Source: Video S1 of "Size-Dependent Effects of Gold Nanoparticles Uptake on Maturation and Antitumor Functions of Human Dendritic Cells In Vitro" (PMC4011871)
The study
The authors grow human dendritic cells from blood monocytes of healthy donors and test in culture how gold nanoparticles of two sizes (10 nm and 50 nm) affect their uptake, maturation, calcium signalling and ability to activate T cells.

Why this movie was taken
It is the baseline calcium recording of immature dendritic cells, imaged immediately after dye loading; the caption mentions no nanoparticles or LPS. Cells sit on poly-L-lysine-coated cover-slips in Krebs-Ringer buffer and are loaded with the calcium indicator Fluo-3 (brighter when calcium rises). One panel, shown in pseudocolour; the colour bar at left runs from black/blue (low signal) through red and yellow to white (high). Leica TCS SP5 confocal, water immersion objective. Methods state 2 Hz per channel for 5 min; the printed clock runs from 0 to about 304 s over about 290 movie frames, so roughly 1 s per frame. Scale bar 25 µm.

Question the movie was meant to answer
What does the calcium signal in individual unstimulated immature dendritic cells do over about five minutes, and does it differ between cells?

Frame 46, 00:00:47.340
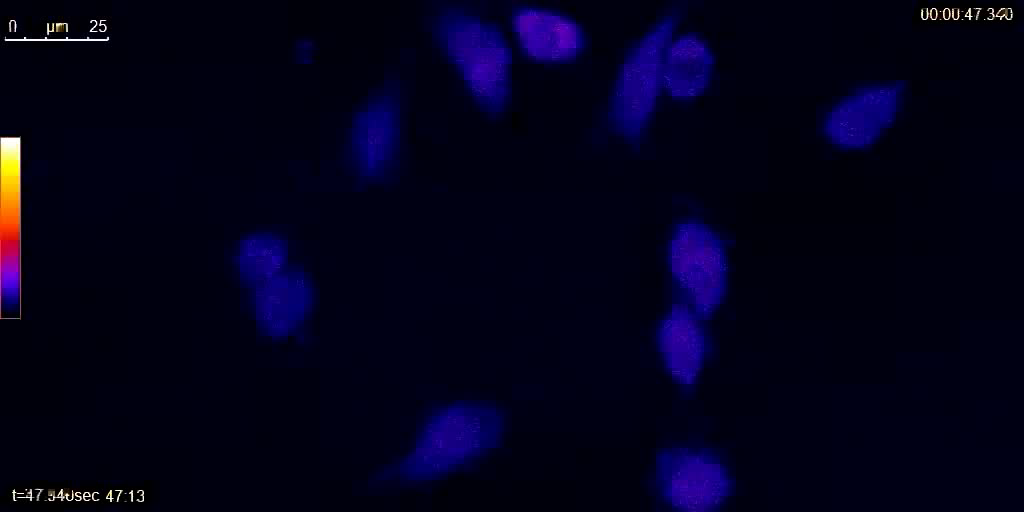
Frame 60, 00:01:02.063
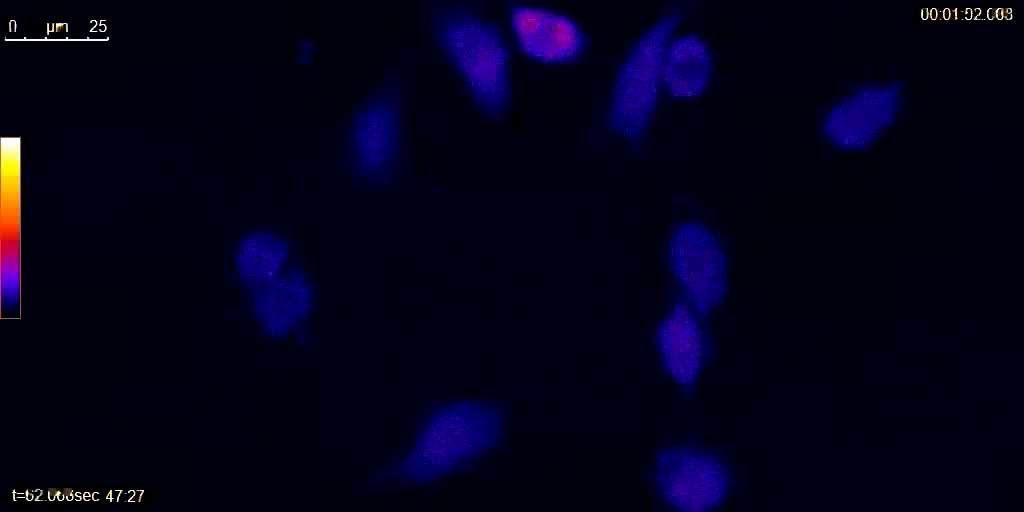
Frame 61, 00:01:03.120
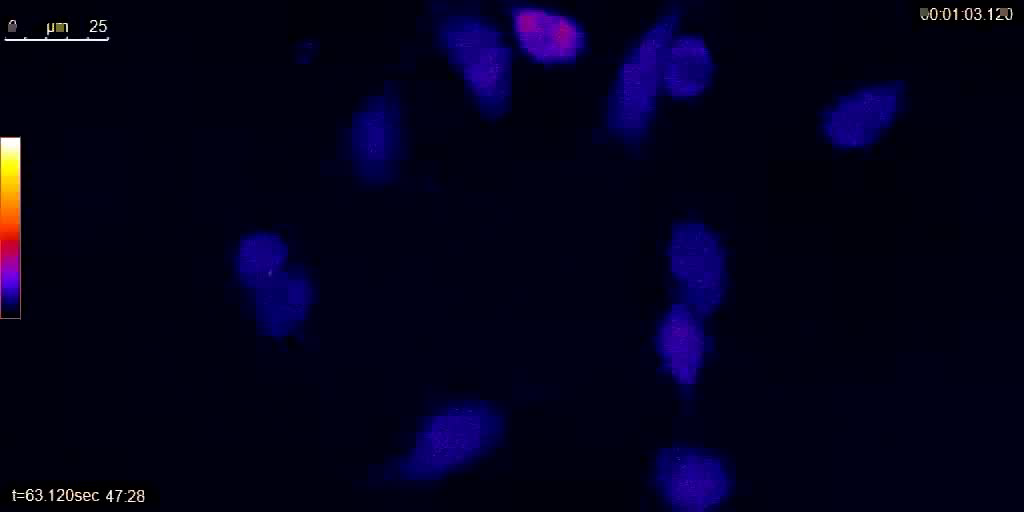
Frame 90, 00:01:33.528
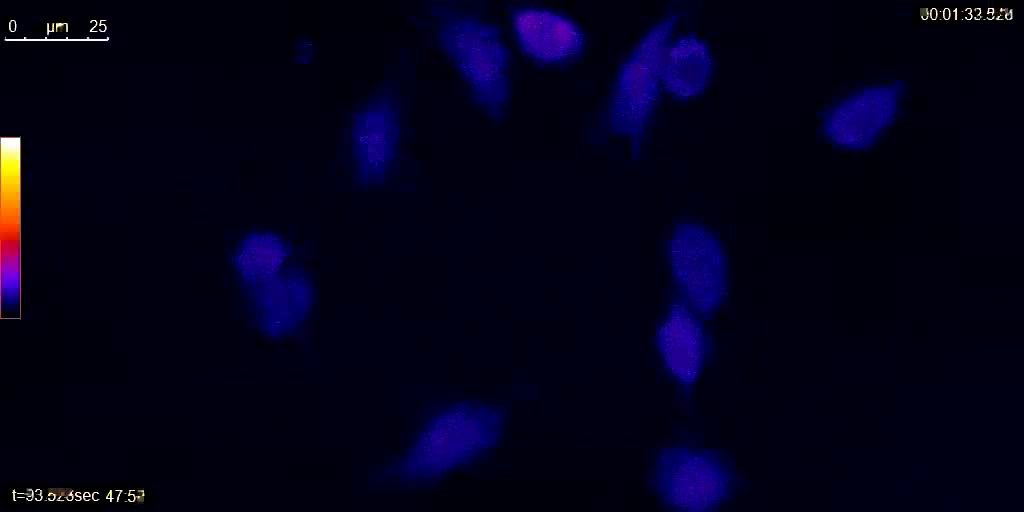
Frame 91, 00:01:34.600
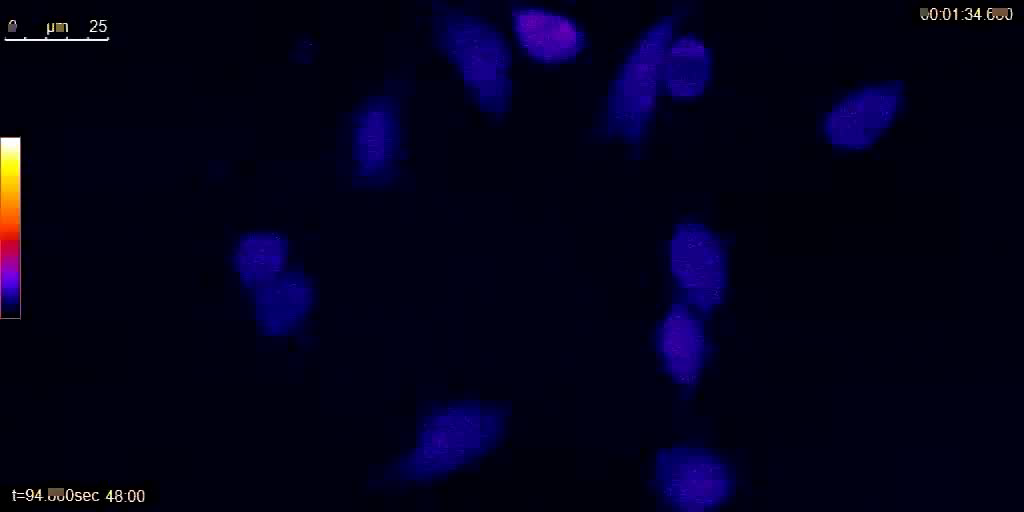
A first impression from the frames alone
Onsets follow distance from the brightest cell: a possible slow paracrine wave. Rises recorded in the notes start in the brightest cell near 56 s, the elongated cell by the round one near 63-65 s, the elongated cell above the left pair shortly before its 71 s peak, and the upper left-pair cell near 77 s. That order matches increasing distance from the brightest cell. Against the scale bar, the spacing gives very roughly a few micrometres per second. A diffusing signal such as ATP could act at this scale, so field-level independence may have been assumed too early. Against it, the elongated cell closest to the brightest one, the round cell and the vertical pair show no clear matching response, and with so few cells chance ordering is quite possible. Responder heterogeneity is speculation.

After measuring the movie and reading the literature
One near-to-far calcium sequence; wave not shown
Once in five minutes, four resting dendritic cells brightened after the brightest cell in roughly near-to-far order, but its two later rises were not followed by the same cells, and one movie of 12 cells cannot tell a slow travelling signal from cells flickering independently.

First, what could not be tested. No blocker, flow change or second untreated field exists, so the cause is untouched. The chance test is also weak: a wave reaching the five nearest cells, planted in shuffled traces, was caught in only 3-10 % of trials. This movie can fail to support a wave; it cannot rule one out.

What is seen. Resting immature dendritic cells flicker in calcium, and I traced 12 of them. One reproduces the peak times of the paper's Figure 3A control, so the traces are sound. Between 57 and 79 s the brightest cell rises, followed by four others: the elongated cell by the round one, the round cell (missed by the first reader), the elongated cell above the left pair, and the upper left-pair cell. At the foot of the rise, with compression steps removed, these four follow distance at about 4 µm/s. In the uncorrected trace, and at 20 % rise, half-rise or peak, the order changes.

What speaks against a wave. The nearest cell, 17 µm away, has no clear rise, and six of 12 cells are silent, including some nearer than the last responder. The brightest cell rises again at 122 and 214 s, and neither time do the same followers respond. Delay does not grow with distance over all event pairs. Allowing for 33 possible source events, the order has p 0.10-1.00, with 10 of 12 analyses at 0.60 or above. Four testable treated movies show no excess of ordered runs.

What speaks for it. Taken alone, the event is moderately unusual (p 0.004-0.25), it ranks first of 33 sources in four of 12 analyses, and one fragile variant reaches 0.0007. In this movie nearby cells are also more synchronous than distant ones, even without touching pairs (p 0.037 raw, 0.010 corrected), though the other movies do not clearly show it. Local coupling therefore deserves some weight, with blur and compression as rivals.

I favour irregular oscillators, largely independent, lining up once: about 85 %. That is an inference.

The passages and calcium figures of the paper that I read treat each cell alone. Calcium waves between separated microglia, and spread between dendritic cells by nanotubes, are already reported, so a true wave would be a slower, spontaneous case of a known kind. Many untreated fields, with apyrase or P2 block, would settle it.

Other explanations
1) Slow paracrine wave from A, about 10-12 %. For: foot-of-rise order in 4 of 4 clear responders after step removal; main events of C, D and F start within about 20 s of each other. Against: nearest cell B unclear and 6 of 12 cells silent; 0 of 2 repeats; order changes at 20 % rise, half-rise and peak. Free ATP diffusion would be faster and not linear in time (inference). A subset-only wave is not excluded, because the test could hardly see it.
2) Weak local synchrony without a wave, about 20 % (may coexist with the leading reading). For: in S1 zero-lag correlation falls with distance, rho -0.25, p 0.03; after step removal -0.34, p below 1/400; excluding touching pairs p 0.037 raw and 0.010 corrected, excluding A-B too 0.068 and 0.028. Against: J-K at 127 µm is among the strongest pairs; 1 of 5 other movies (S4) shows it, p 0.03, becoming 0.12 without close pairs. Blur or compression between neighbours can mimic it.
3) Codec, focus or drift: under 3 % for the main rises in A, C and F, which last many frames and are cell-specific while empty areas stay flat. It does alter onset times of F, B and K.
4) Flow or a common stimulus: untested.

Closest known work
Nearest opened: PMC5553643 (passages), calcium waves among separated BV-2 microglia at 10.4 ± 2.7 µm/s, by ATP/ADP and P2Y12/13. Same: separated myeloid cells, delay across a gap. Differs: mechanically triggered, different cell, faster.
PMC5788888 (passages): review saying dendritic cells pass calcium fluxes by nanotubes within seconds to cells up to 500 µm away (its source, Watkins and Salter 2005, not opened). Same: spread between DCs. Differs: nanotubes, much faster.
PMC4011871 (opened): the same movie, per-cell oscillations only; cites Vukcevic et al. (not found in search, not opened).
PMC2917103 (abstract opening only): spontaneous calcium oscillations as sequences of random spikes.
Left as new if real: spontaneous, slow, partial recruitment in unstimulated human immature DCs. Not established here.

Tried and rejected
First segmentation lost D, E and G, and the second merged C with D; hand-placed C and D regions replaced it. Local p 0.0007 rejected as headline: depends on baseline frame, onset rule and codec correction. My first planted wave (all 11 cells, every A event) overstated sensitivity; the realistic plant showed low power and moved the verdict from not supported to cannot tell. A 4-5 µm/s order after A's second rise, corrected trace n 4, rho 0.8, did not hold in a check. Excess event pairs in S2 coincide with frame-wide jumps, and its lag-distance rho was negative. Spill from C into D rejected by timing.

